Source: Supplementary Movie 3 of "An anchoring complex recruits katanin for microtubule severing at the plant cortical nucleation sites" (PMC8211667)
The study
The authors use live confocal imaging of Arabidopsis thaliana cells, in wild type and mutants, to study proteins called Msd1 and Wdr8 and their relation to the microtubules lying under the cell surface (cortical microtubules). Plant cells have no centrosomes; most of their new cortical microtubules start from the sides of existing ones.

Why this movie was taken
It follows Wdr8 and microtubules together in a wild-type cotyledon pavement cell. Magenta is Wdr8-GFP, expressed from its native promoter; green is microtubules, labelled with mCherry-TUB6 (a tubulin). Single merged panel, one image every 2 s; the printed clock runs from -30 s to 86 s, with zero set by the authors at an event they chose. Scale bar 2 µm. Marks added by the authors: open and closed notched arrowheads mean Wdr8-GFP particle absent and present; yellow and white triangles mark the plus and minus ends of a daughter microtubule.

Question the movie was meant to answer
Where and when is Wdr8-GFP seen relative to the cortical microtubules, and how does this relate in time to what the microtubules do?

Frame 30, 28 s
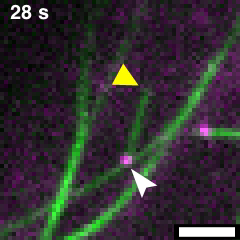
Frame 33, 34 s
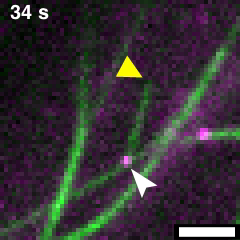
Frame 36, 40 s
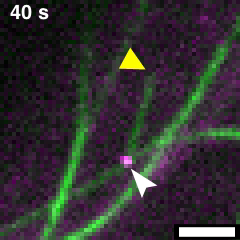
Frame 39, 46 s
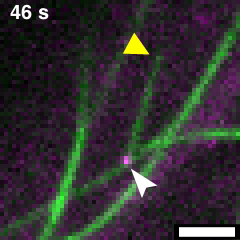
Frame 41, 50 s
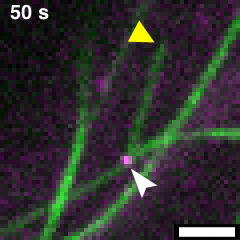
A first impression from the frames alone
An incoming antiparallel polymer halts at the Wdr8-marked branch base for about 20 s and moves past as Wdr8 is lost. Seen: extra tubulin comes in along the neighbouring young microtubule, through the bundle and back along the mother. It reaches the Wdr8 particle at about 52-54 s. The mother beyond the particle stays at single-microtubule level until 72-76 s, when tubulin appears behind the site in the same few seconds that Wdr8-GFP falls and the daughter detaches. Established: plus ends can stall at obstacles, and other work places katanin at crossovers and nucleation sites. Inference: the Wdr8/γ-tubulin base may act as a roadblock, or the arriving end may help take the complex apart and trigger release. The order within 72-76 s is unresolved, and coincidence is possible in one event.

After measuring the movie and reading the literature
Growing microtubule stalls at another's branch point
In a living plant cell, a microtubule growing along an older one stopped for about 15 s where a young branch was attached and then got past it around the time the branch's anchor protein left; a second movie shows a similar stall, but there the anchor stayed for about another minute.

Plant microtubules often start as branches on the side of an older "mother". The first reader saw another polymer run back along the mother, halt at the Wdr8-marked base of a branch, and move past as Wdr8 was lost. The halt is real in this one event; its cause, and any tie to release, are untested.

A kymograph along the incoming route shows a front moving through the bundle onto the mother. Step fits place it 1.43 µm from the base at 34 s and 0.22 µm at 52 s, then at the base. The mother beyond keeps its brightness until 66 s. The view is steady, no frame is repeated, and the daughter does not brighten, so the polymer did not turn up the branch. The hold lasts about 15 s.

How it ends is less certain. Tubulin 0.3-0.7 µm past the base is raised from 70 s, while the first clear Wdr8 fall is at 74 s and fast growth starts at 78 s. That suggests passage begins about two frames before the loss. But the same region was as bright in two frames before arrival, at 20 and 24 s, so the order stays suggestive. At 70-76 s the new signal is shifted about 0.25 µm toward the daughter, then returns to the mother at 78 s, as if an end grew round an obstacle; that is inference.

Movie 1, another wild-type cell with Msd1a-GFP, gives one independent case. A front from the same side covers 3.6 µm at 0.09 µm/s, reaches the marked base at 32 s, and shows no clear signal beyond it until about 56 s; Msd1a remains until about 120 s. Another end shrinks toward that base at 60-78 s, so only its stop is firm. In Movie 11 an end from the opposite side slows for at most about 8 s, and the γ-tubulin marker stays about 45 s more. In the main movie the same front passed another Wdr8 particle, with no visible mother, without stopping.

Counts: same-side arrivals stalled in 2 of 2 (one is the prompting event), the opposite side in 0 of 1, and passage matched loss of the particle in neither of the two other movies. A chance pause is not excluded. The wdr8 movie was only viewed, and hints at an end parked at a base without Wdr8. Pausing at barrier microtubules is already described in Arabidopsis. The source paper plots this movie along the daughter and does not discuss the arrival in the text read; its Supplementary Information was not opened. Needed: a plus-end marker, many branches scored by approach side, and the wdr8 mutant.

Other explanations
1. Spontaneous plus-end pause that fell at the base. For: pauses occur in plant arrays and n is 2. Against: no other stop longer than about 4 s on the measurable path (about 3-4 µm in each movie; the bundle stretch, about 32-36 s in the main movie, is not measurable). About 0.3.
2. Wdr8 particles block growing ends in general. Against, 1 of 1: the same front passed the right-hand Wdr8 particle at about 24 s without a stop (0.79 µm at 22 s, 1.14 at 24 s, 1.50 at 26 s), and that particle stayed bright to 36 s. It had no visible mother, so the geometry differs. About 0.05.
3. The arriving polymer triggers release. For: passage and Wdr8 loss fall within about 4-8 s in the main movie; the right-hand particle was also lost, at 38-40 s, about 14 s after the front passed it. Against: in Movie 1 Msd1a outlasts first passage by about 50-65 s, depending on the window; in Movie 11 MZT1 outlasts it by about 45 s; release here is at an ordinary time against the paper's mean of 63.8 ± 32.3 s after nucleation. About 0.1.
4. Loss of the site lets the polymer through. For: fast advance starts only at 78 s, after most Wdr8 has gone, and the earlier creep is near the noise seen at 20-24 s. Against: sustained signal beyond the base from 70 s with Wdr8 still high; in Movie 1 the polymer seems to pass with Msd1a present. About 0.35 as a contributor; it can act together with a stall at the base.
5. Drift, repeated frames, bleed-through or turning onto the daughter: tested in checks, not supported for the halt. Under 0.05.

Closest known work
Nearest opened: PMC4715342 (opened by keyword passages), encounter-based catastrophe in Arabidopsis cortical microtubules. Same: growing ends often pause at a barrier microtubule, seen as mechanical blocking, and a weakly attached end can detach, swing and cross. Differs: barriers are microtubules met at an angle, bundling encounters were excluded, no nucleation-site marker is described in the passages read. Left as new: the pause of an end already running along the mother at a marked branch base (2 events).
PMC8211667 (source, opened): same movies, base and release, without the arriving polymer.
PMC10095862 (katanin targeting review) and PMC10940162 (release from γ-TuRC in vitro): seen in search only, not opened.
Searches in checks returned no report of such a stall; they cover titles and abstracts of open papers only.

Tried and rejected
Drift and repeated frames: none. Turning onto the daughter: no intensity rise. Stall at any Wdr8 particle: the right-hand one was passed. Passage tied to release: not repeated in Movies 1 and 11. A firm statement that passage precedes Wdr8 loss: withdrawn to suggestive, because pre-arrival frames at 20 and 24 s reach the same levels. First Movie 1 kymographs used a path off the mother left of the base; redone in a check. The Movie 1 left-side step fit is unstable, so fixed windows were used: 0.2-0.5 µm rises from about 56 s, 0.5-0.9 µm only from about 68-74 s. ktn1 kymographs at the marked base: no clean arrival on the mother, not counted. Movie 14: no front at the marked base. wdr8 movie: the mother looks brighter on the daughter's side of the base until about 22-26 s, already before the daughter appears, which could be an end parked there without Wdr8 and would speak against a Wdr8-dependent block; not measured.

